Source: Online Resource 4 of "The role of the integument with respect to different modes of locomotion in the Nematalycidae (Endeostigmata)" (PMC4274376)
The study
The authors compare body-surface features among genera of worm-like soil mites using low-temperature scanning electron microscopy, and film live Osperalycus tenerphagus to interpret how those features are used in movement. Earlier locomotion work covered only Gordialycus, a much longer genus.

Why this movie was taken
It is a close-up of the body of a live late-instar O. tenerphagus, collected from silty clay loam in Ohio, mounted in immersion oil under a coverslip and filmed by phase contrast with a digital camcorder. There is no stain or marker. The body is lined with ring-like striations (annuli). A long anterior region separates legs I–II from legs III–IV; the genitalia lie directly behind the part bearing legs III–IV (the metapodosoma), followed by a long posterior region. Single view, two successive clips: first normal speed, then quarter speed. No clock or scale bar is visible; adults are about 0.6 mm long and 0.04 mm wide.

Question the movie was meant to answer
How do the different regions of the body change shape as the mite moves, and are changes in one region related in time to changes in another?

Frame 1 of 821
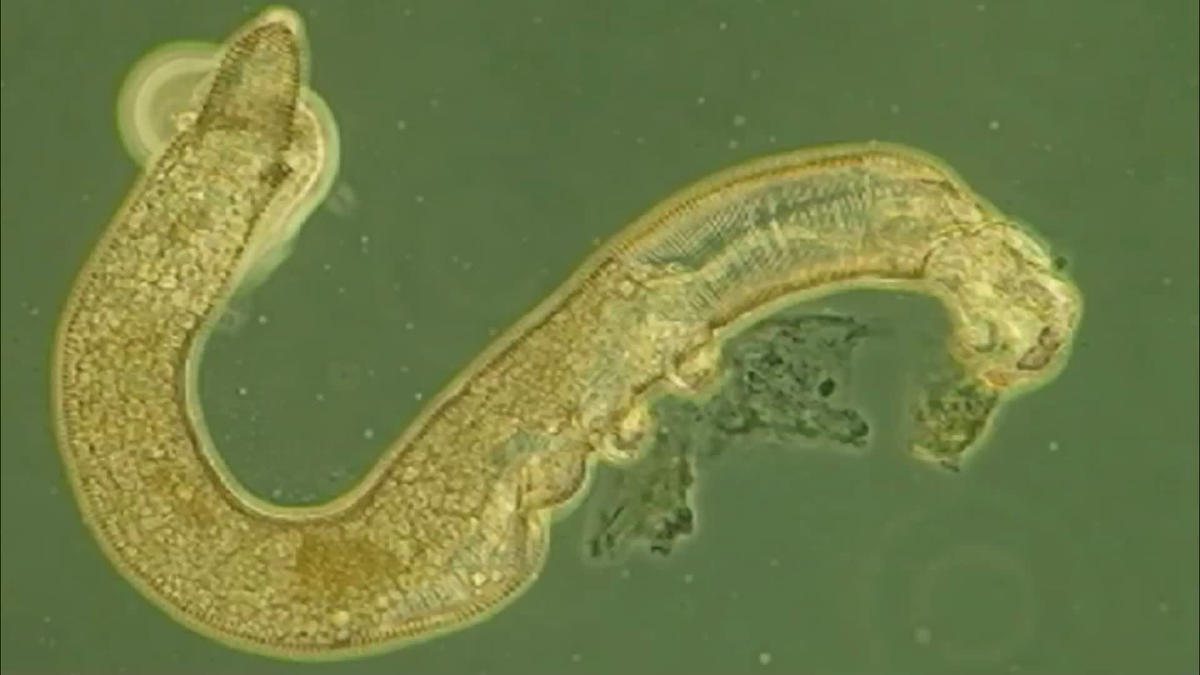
Osperalycus tenerphagus is a soft, worm-like mite with legs too short and far apart to carry its body, so locomotion has to come largely from the trunk. Soft-bodied arthropods generally move this way with a hydrostatic skeleton: muscles pull on flexible cuticle around nearly incompressible fluid and tissue, so shortening one region can widen it or push contents elsewhere. The annuli probably let the cuticle fold and stretch lengthwise. The movie asks whether the regions change shape independently or in linked timing, for instance one bracing while another extends.

The mite is strongly bent into an S, its mouthpart end curled ventrally with legs I–II folded close by. Behind them, the anterior region is slender and comparatively clear, its fine annuli resolved by phase contrast. The ventral bulges that follow appear to be legs III–IV, and the swelling just behind them is probably the genital region. From about this level back, rounded refractile bodies crowd the trunk to near its tapered tip; these may be storage or digestive tissue, and a denser patch among them may be gut contents. Any shifts in this packing could reveal internal displacement. The bends suggest uneven muscle shortening or confinement under the coverslip, but one frame cannot show which region is contracting.

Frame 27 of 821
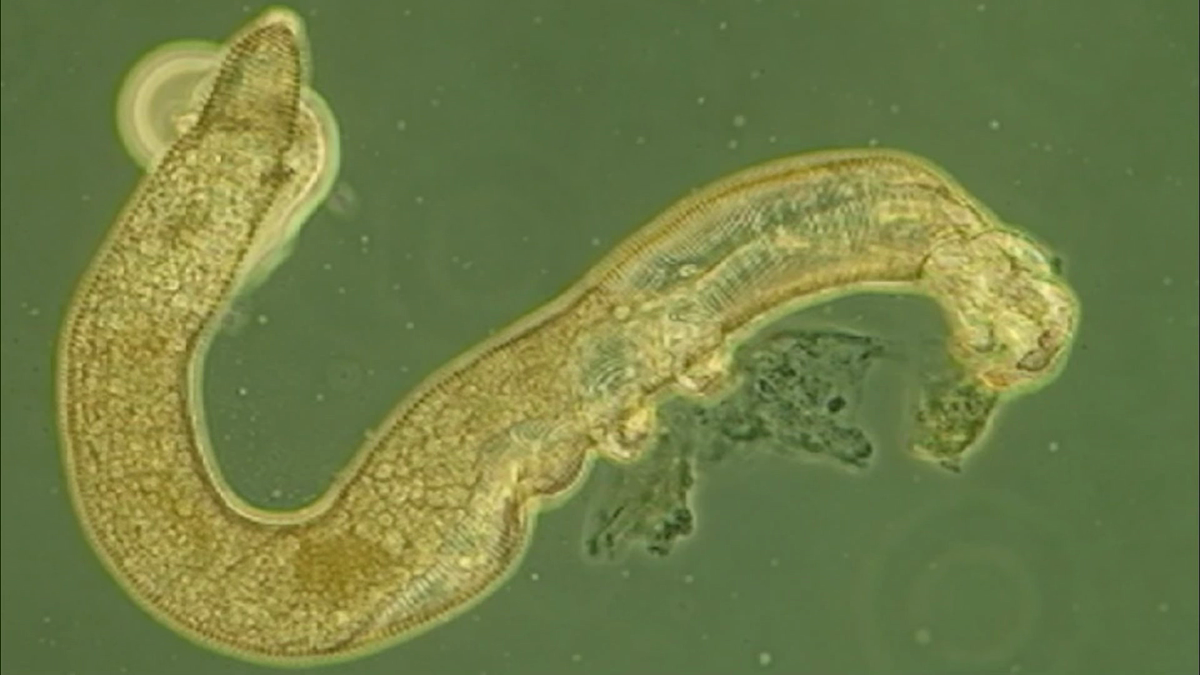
The mite is drawing the contents of its middle tailward while both ends stay in place. The refractile droplet above legs III–IV slides back by about a sixth of a body width, and legs III–IV edge forward past it, so contents and wall move in opposite directions. The dense internal patch farther back barely moves, and the distance from it to the legs grows only slightly.

The nearly straight back behind the legs turns into a shallow dorsal hump, while the ventral wall behind the genital swelling draws inward. The width there hardly changes, so the hump is bending rather than swelling, perhaps because a lengthening trunk must bow between two nearly fixed ends. Clear patches with curved striations become sharper above legs III–IV as the granules leave, though a focus shift could contribute.

The anterior region shortens slightly as the legs approach its front end, and its arch begins to sink. This is a first, small hint that the regions change together. One of the front legs extends briefly and folds back without shifting the mouthparts.

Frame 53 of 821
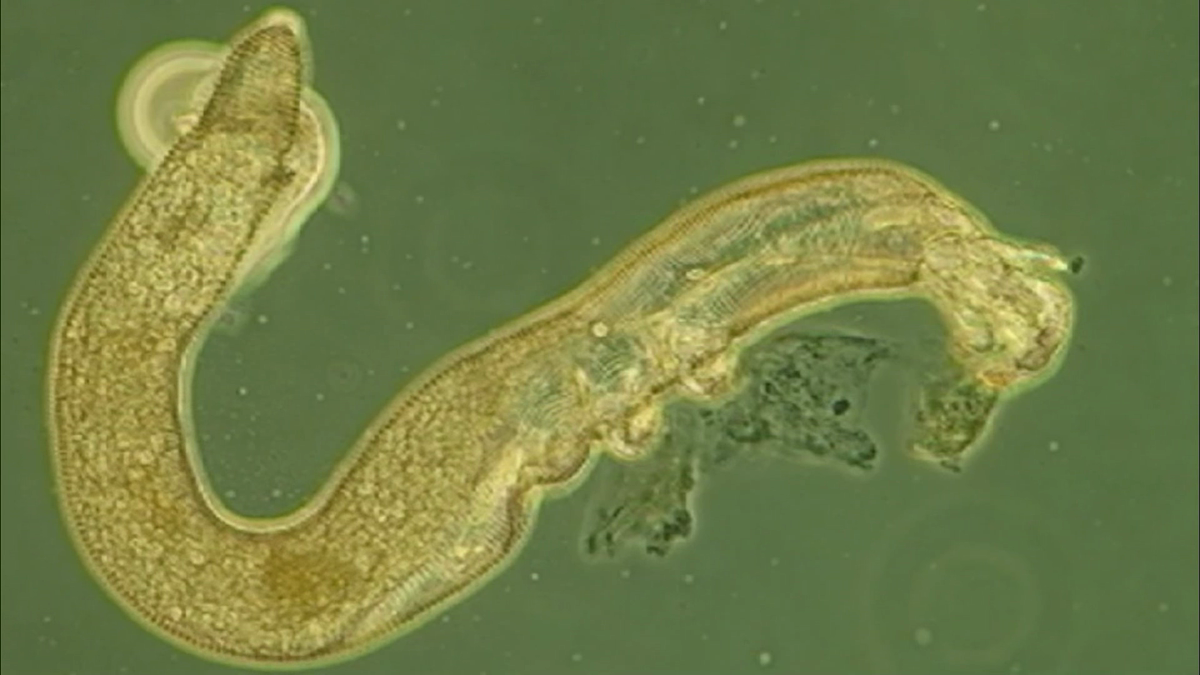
The mite is shifting the contents of its middle backward while legs III–IV and both body ends stay nearly in place. The dense internal patch and neighbouring granules move toward the tail, as does the refractile droplet above legs III–IV. The posterior bend moves the same way at nearly constant width, so the wall travels along with at least some of the contents and this isn't clearly fluid flowing through a stationary tube.

The distance from legs III–IV to the dense patch grows by about a tenth, so the trunk behind the legs is probably lengthening, perhaps as local muscles relax or contents are pressed backward. The dorsal hump behind the legs becomes more pronounced without the trunk widening, as expected if a longer trunk bows further.

The anterior region changes in step: its arch sinks, its front end behind legs I–II draws back slightly, and the stretch between legs III and that front end shortens by a few percent at unchanged width. Loss of length in front therefore coincides with gain of length behind the legs. A front leg unfolds partway through and stays extended, but the mouthparts do not advance, so the leg shows no visible traction.

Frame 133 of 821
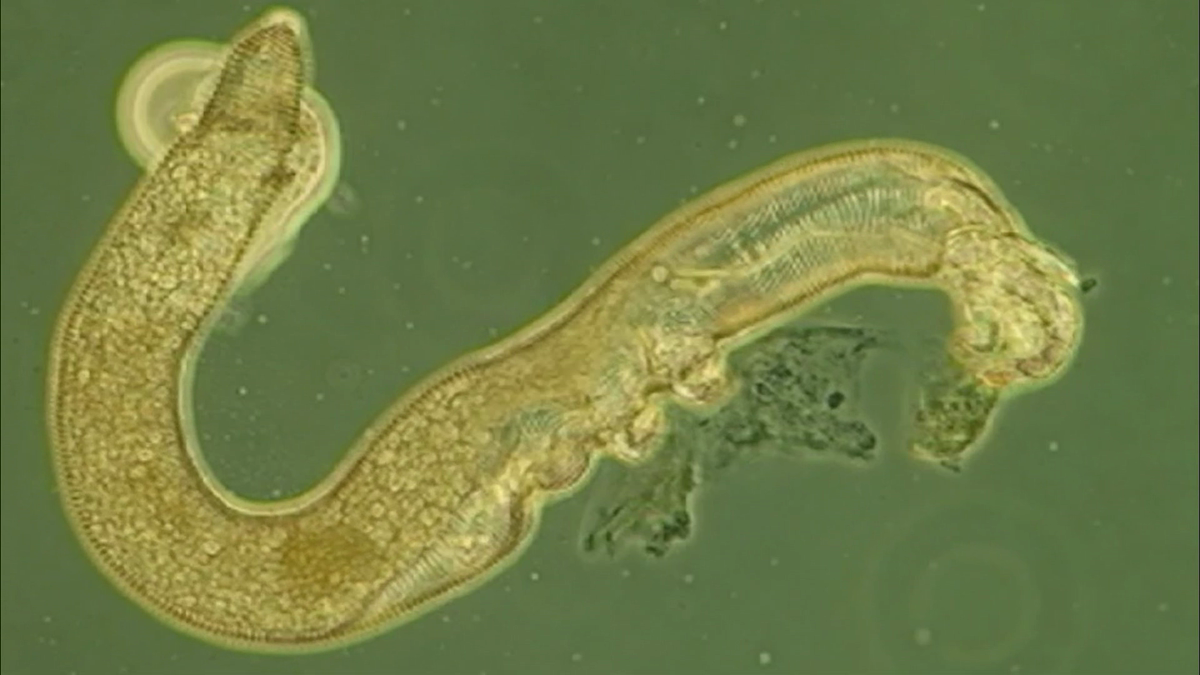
The mite's middle trunk reverses, and its contents now move forward in a late surge. At first the dense patch and the refractile droplet creep slightly farther tailward, then both turn back, slowly at first and then several times faster near the end. The droplet passes above legs III–IV, which slip only slightly tailward, and granular tissue moves into the formerly clear metapodosoma behind it. The dense patch moves less than half as far, so the contents do not shift as one rigid block.

Over the same late stretch the anterior region, which had kept shortening while the contents crept tailward, lengthens by about a fifth and arches dorsally. Its width hardly changes. Its annuli become sharper, and the posterior bend draws forward. Front and middle now change together in the opposite sense to the earlier withdrawal. Contraction behind the legs probably presses fluid and tissue forward to extend the anterior region, though anterior muscles pulling on the contents remain possible.

A front leg folds, makes one full stroke and folds again during the slow phase, then extends once more as the surge gathers speed. The mouthparts stay against the debris throughout, so leg strokes don't appear to drive the movement.

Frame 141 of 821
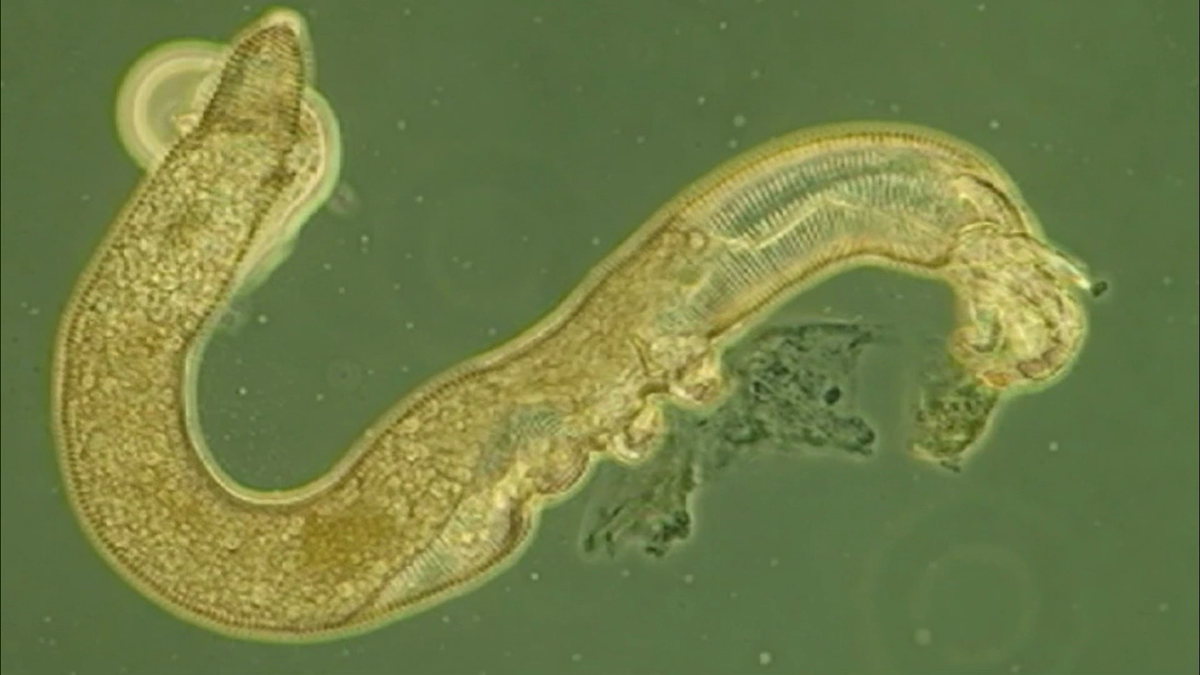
The mite is continuing the forward surge, carrying granular tissue beyond legs III–IV into the base of the anterior region. The droplet leads, with granules close behind it, while the dense patch advances a shorter distance. Legs III–IV and the tail tip barely move and the mouthparts stay put. The anterior region takes up the change by lengthening, at nearly unchanged width, and arching more strongly dorsally. Its front end behind legs I–II edges forward over mouthparts that do not advance. Its annuli show as regular bands over a longer stretch, consistent with the wall being filled and stretched, though focus may contribute.

A fine internal strand, perhaps the oesophagus, changes from a gentle curve to a zigzag as the droplet approaches. The contents gain on the front end, so the strand's span shrinks and it buckles or goes slack. That rules out this strand pulling the contents forward and favours a push from behind. The posterior bend draws inward at the same time with little change in width, so the posterior trunk is probably shortening slightly and supplying some of the push.

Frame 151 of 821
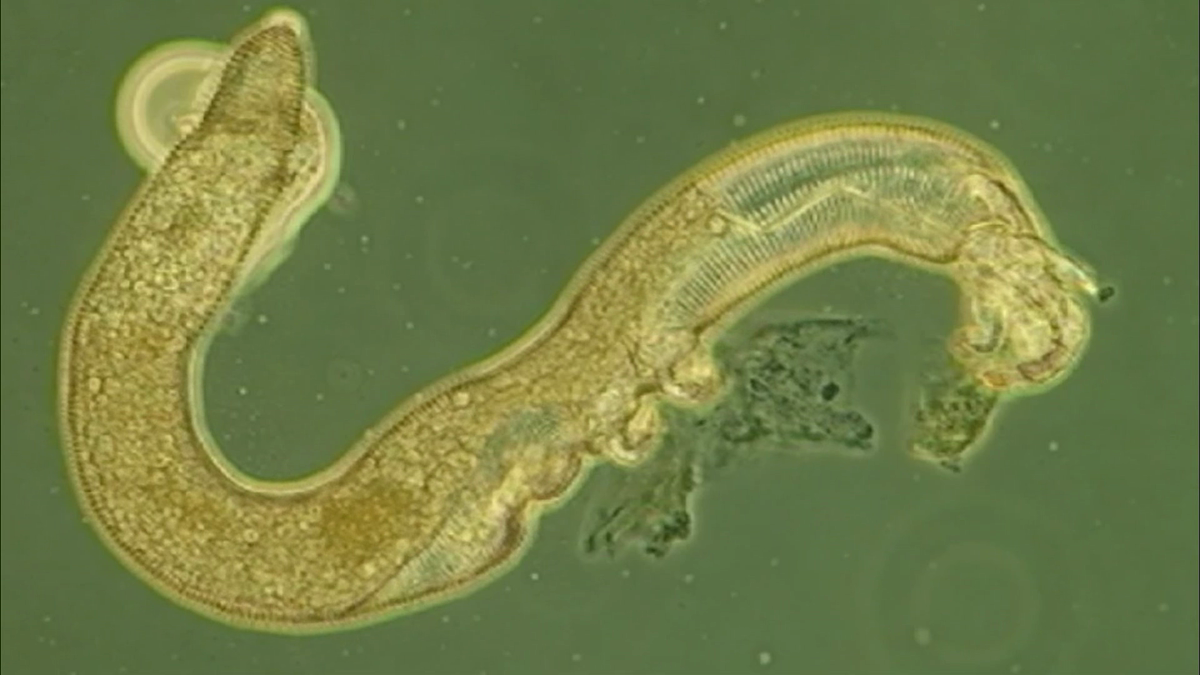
The mite keeps feeding the forward surge from behind, but the push loses speed at its front. The droplet advances most early in this stretch and then more slowly, while the dense patch now covers nearly the same distance. Displacement has therefore reached farther back into the trunk, fitting the idea that posterior shortening supplies part of the push. The posterior bend again draws inward and forward with little loss of width while the tail tip stays in place, perhaps as an anchor. Legs III–IV have begun to slip tailward, legs III by about as much as the anterior front end gains, so they are not acting as a fixed anchor.

The anterior region absorbs the added volume by lengthening and arching further dorsally, its width almost unchanged, and the mouthparts stay against the debris. Granules fill its base mainly on the dorsal side; annuli become visible ventrally almost back to the legs, though focus could help reveal them. The fine strand's zigzag shortens ahead of the droplet, and its bends are displaced forward and dorsally. It is still being compressed rather than pulled taut, which strengthens the case for pushing from behind.

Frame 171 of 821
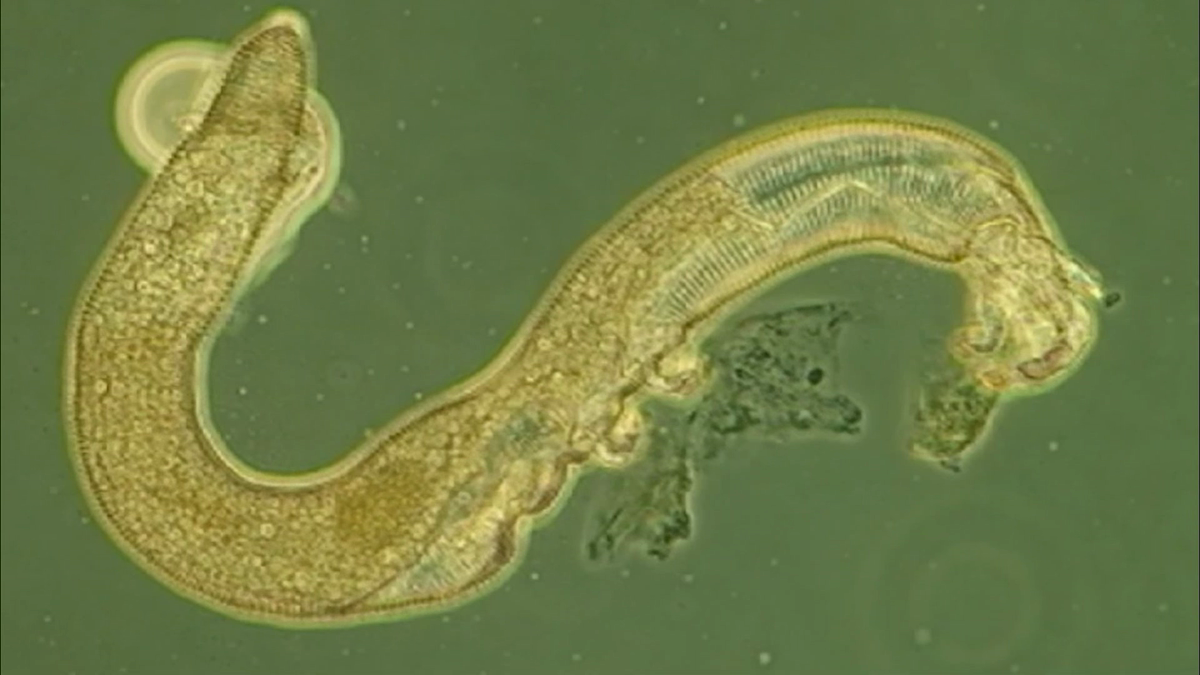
The mite is now shortening its middle from both sides while the anterior region lengthens. The dense patch keeps moving forward, but legs III–IV and the genital swelling slip clearly tailward, so the distance between patch and legs shrinks by more than a tenth and the ventral wall there buckles into deeper folds. This is more direct evidence of longitudinal contraction around and behind the metapodosoma. Debris touching the legs shifts back with them. The backslip is probably a reaction to the anterior region lengthening against mouthparts that do not advance.

Granules push a little farther into the anterior base, mostly dorsally, but their front now gains less ground than the dense patch. The arch hardly rises any more, and the anterior width holds. The added length instead appears as the legs slipping back and, to a smaller extent, the front end behind legs I–II moving forward over the stationary mouthparts. The clear window above legs III–IV stays with the legs, suggesting that contents slide past tissue attached to the wall. The posterior bend continues to draw forward while the tail tip holds.

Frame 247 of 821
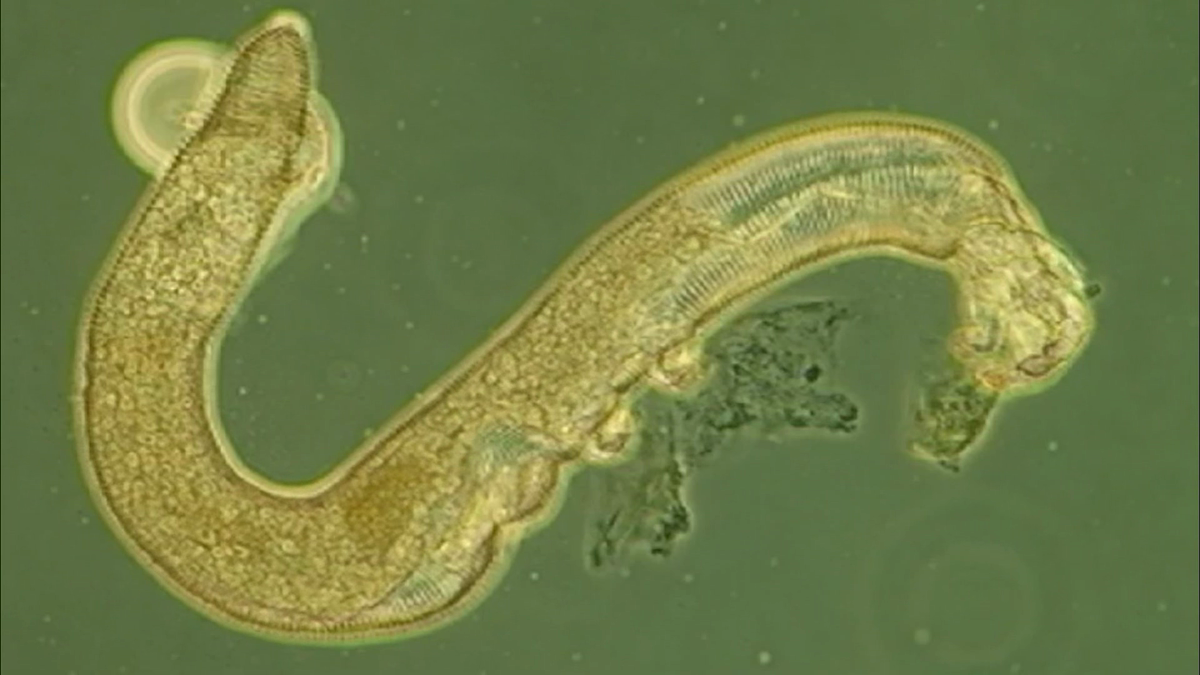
The mite finishes its forward push, then starts to reverse it. At first the dense patch moves forward and stretches along the trunk, legs III–IV slip farther tailward, and the concave dorsal wall above them fills out until nearly straight. The ventral wall behind the genital swelling bulges at the same time, before any contents return. Both fit contraction packing contents into a shortened middle. The anterior region reaches its greatest length, roughly 40% longer than before the surge, at almost the same width.

Movement then almost stops before the contents turn back. The reversal starts in front: the droplet begins to retreat and the anterior front end draws back while the dense patch is still edging forward, and the patch follows only later. The extended front leg, held out through the push, folds as the retreat begins and is extending again by the end. The mouthparts stay against the debris, so the surge has won no head advance.

The dorsal wall stays nearly straight meanwhile, so the metapodosoma has not simply relaxed first. Recoil of stretched anterior cuticle or contraction there could start the return; these frames don't separate the two.

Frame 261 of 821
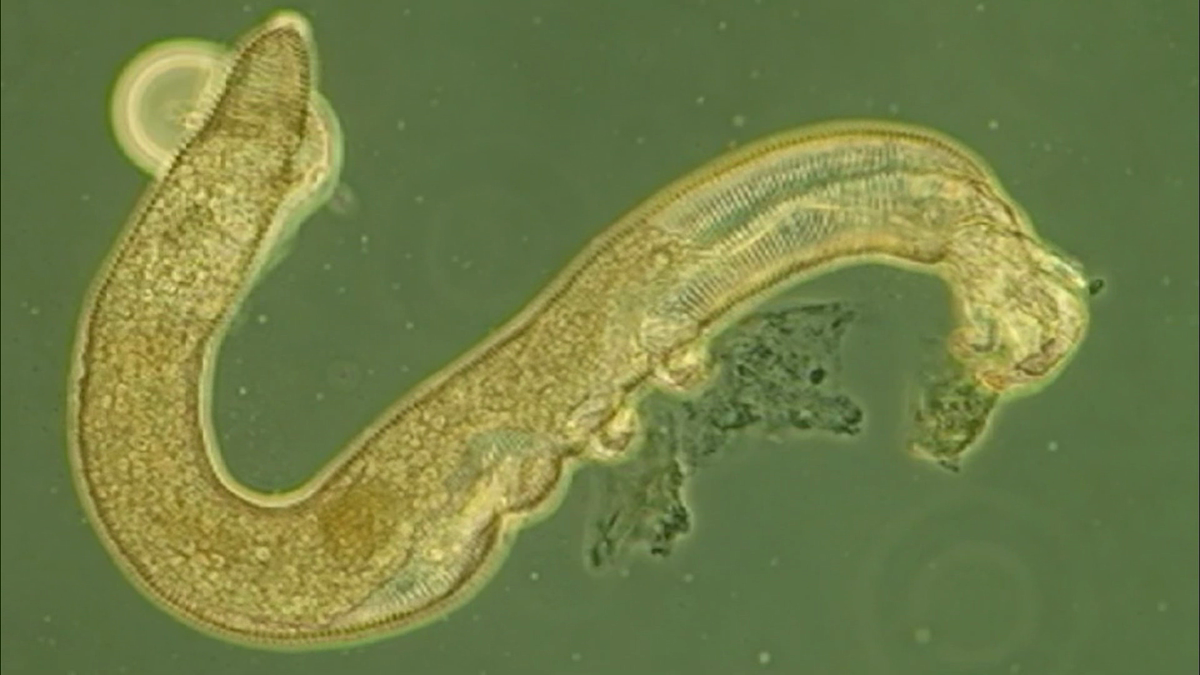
The mite's middle is now lengthening again, undoing the contraction that came with the forward surge. The dense patch and granules move tailward while legs III–IV shift slightly forward, so the distance between legs and patch grows by more than a tenth. The dorsal wall just above the legs starts to dip again, but the trunk there has not become measurably narrower. The exchange of length between regions is therefore clearer than any local exchange of length for width.

The changes are coupled in time across the body. The granule front withdraws from the anterior base, the arch lowers, and the front end behind legs I–II draws back over stationary mouthparts. The anterior region shortens at constant width as the posterior bend moves outward with the tail tip held. The posterior trunk is therefore probably lengthening to take up the returning contents. The return is steady here and near its fastest, but still only about a third as fast as the forward surge at its peak.

Relaxation of the metapodosoma, helped by recoil of the stretched anterior wall, would explain a return slower than the push. Circular or dorsoventral muscles could also contribute, and the frames don't distinguish them.

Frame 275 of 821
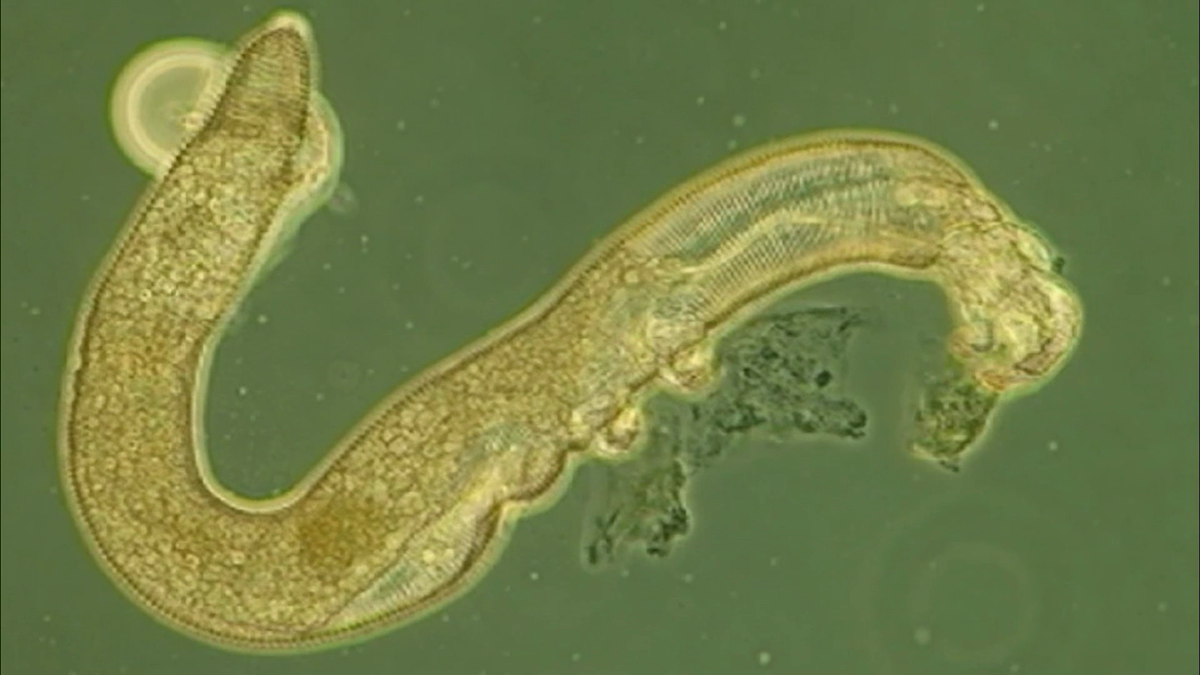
The mite keeps drawing its contents back from the anterior region, continuing the lengthening of its middle. The granules retreat further from the anterior base and the dense patch moves tailward, while legs III–IV edge slightly forward, so the distance between legs and patch grows again. The trunk over the legs becomes slightly thinner dorsally, the first measurable sign that the thickening gained during contraction is being lost. The return runs at full speed at first and slows in the second half, as would be expected if a stored elastic load were running down, though fading muscle action would look the same.

The anterior arch sinks and the region shortens, and the fine strand runs in a smoother curve, as expected if compression from behind is easing. The posterior bend moves outward again with the tail tip held, so the posterior trunk probably accommodates returning contents mainly by lengthening.

An extended front leg folds back during this stretch, yet the withdrawal does not quicken with it and the mouthparts stay in place. The leg therefore does not appear to drive the withdrawal; muscle relaxation and elastic recoil remain plausible.

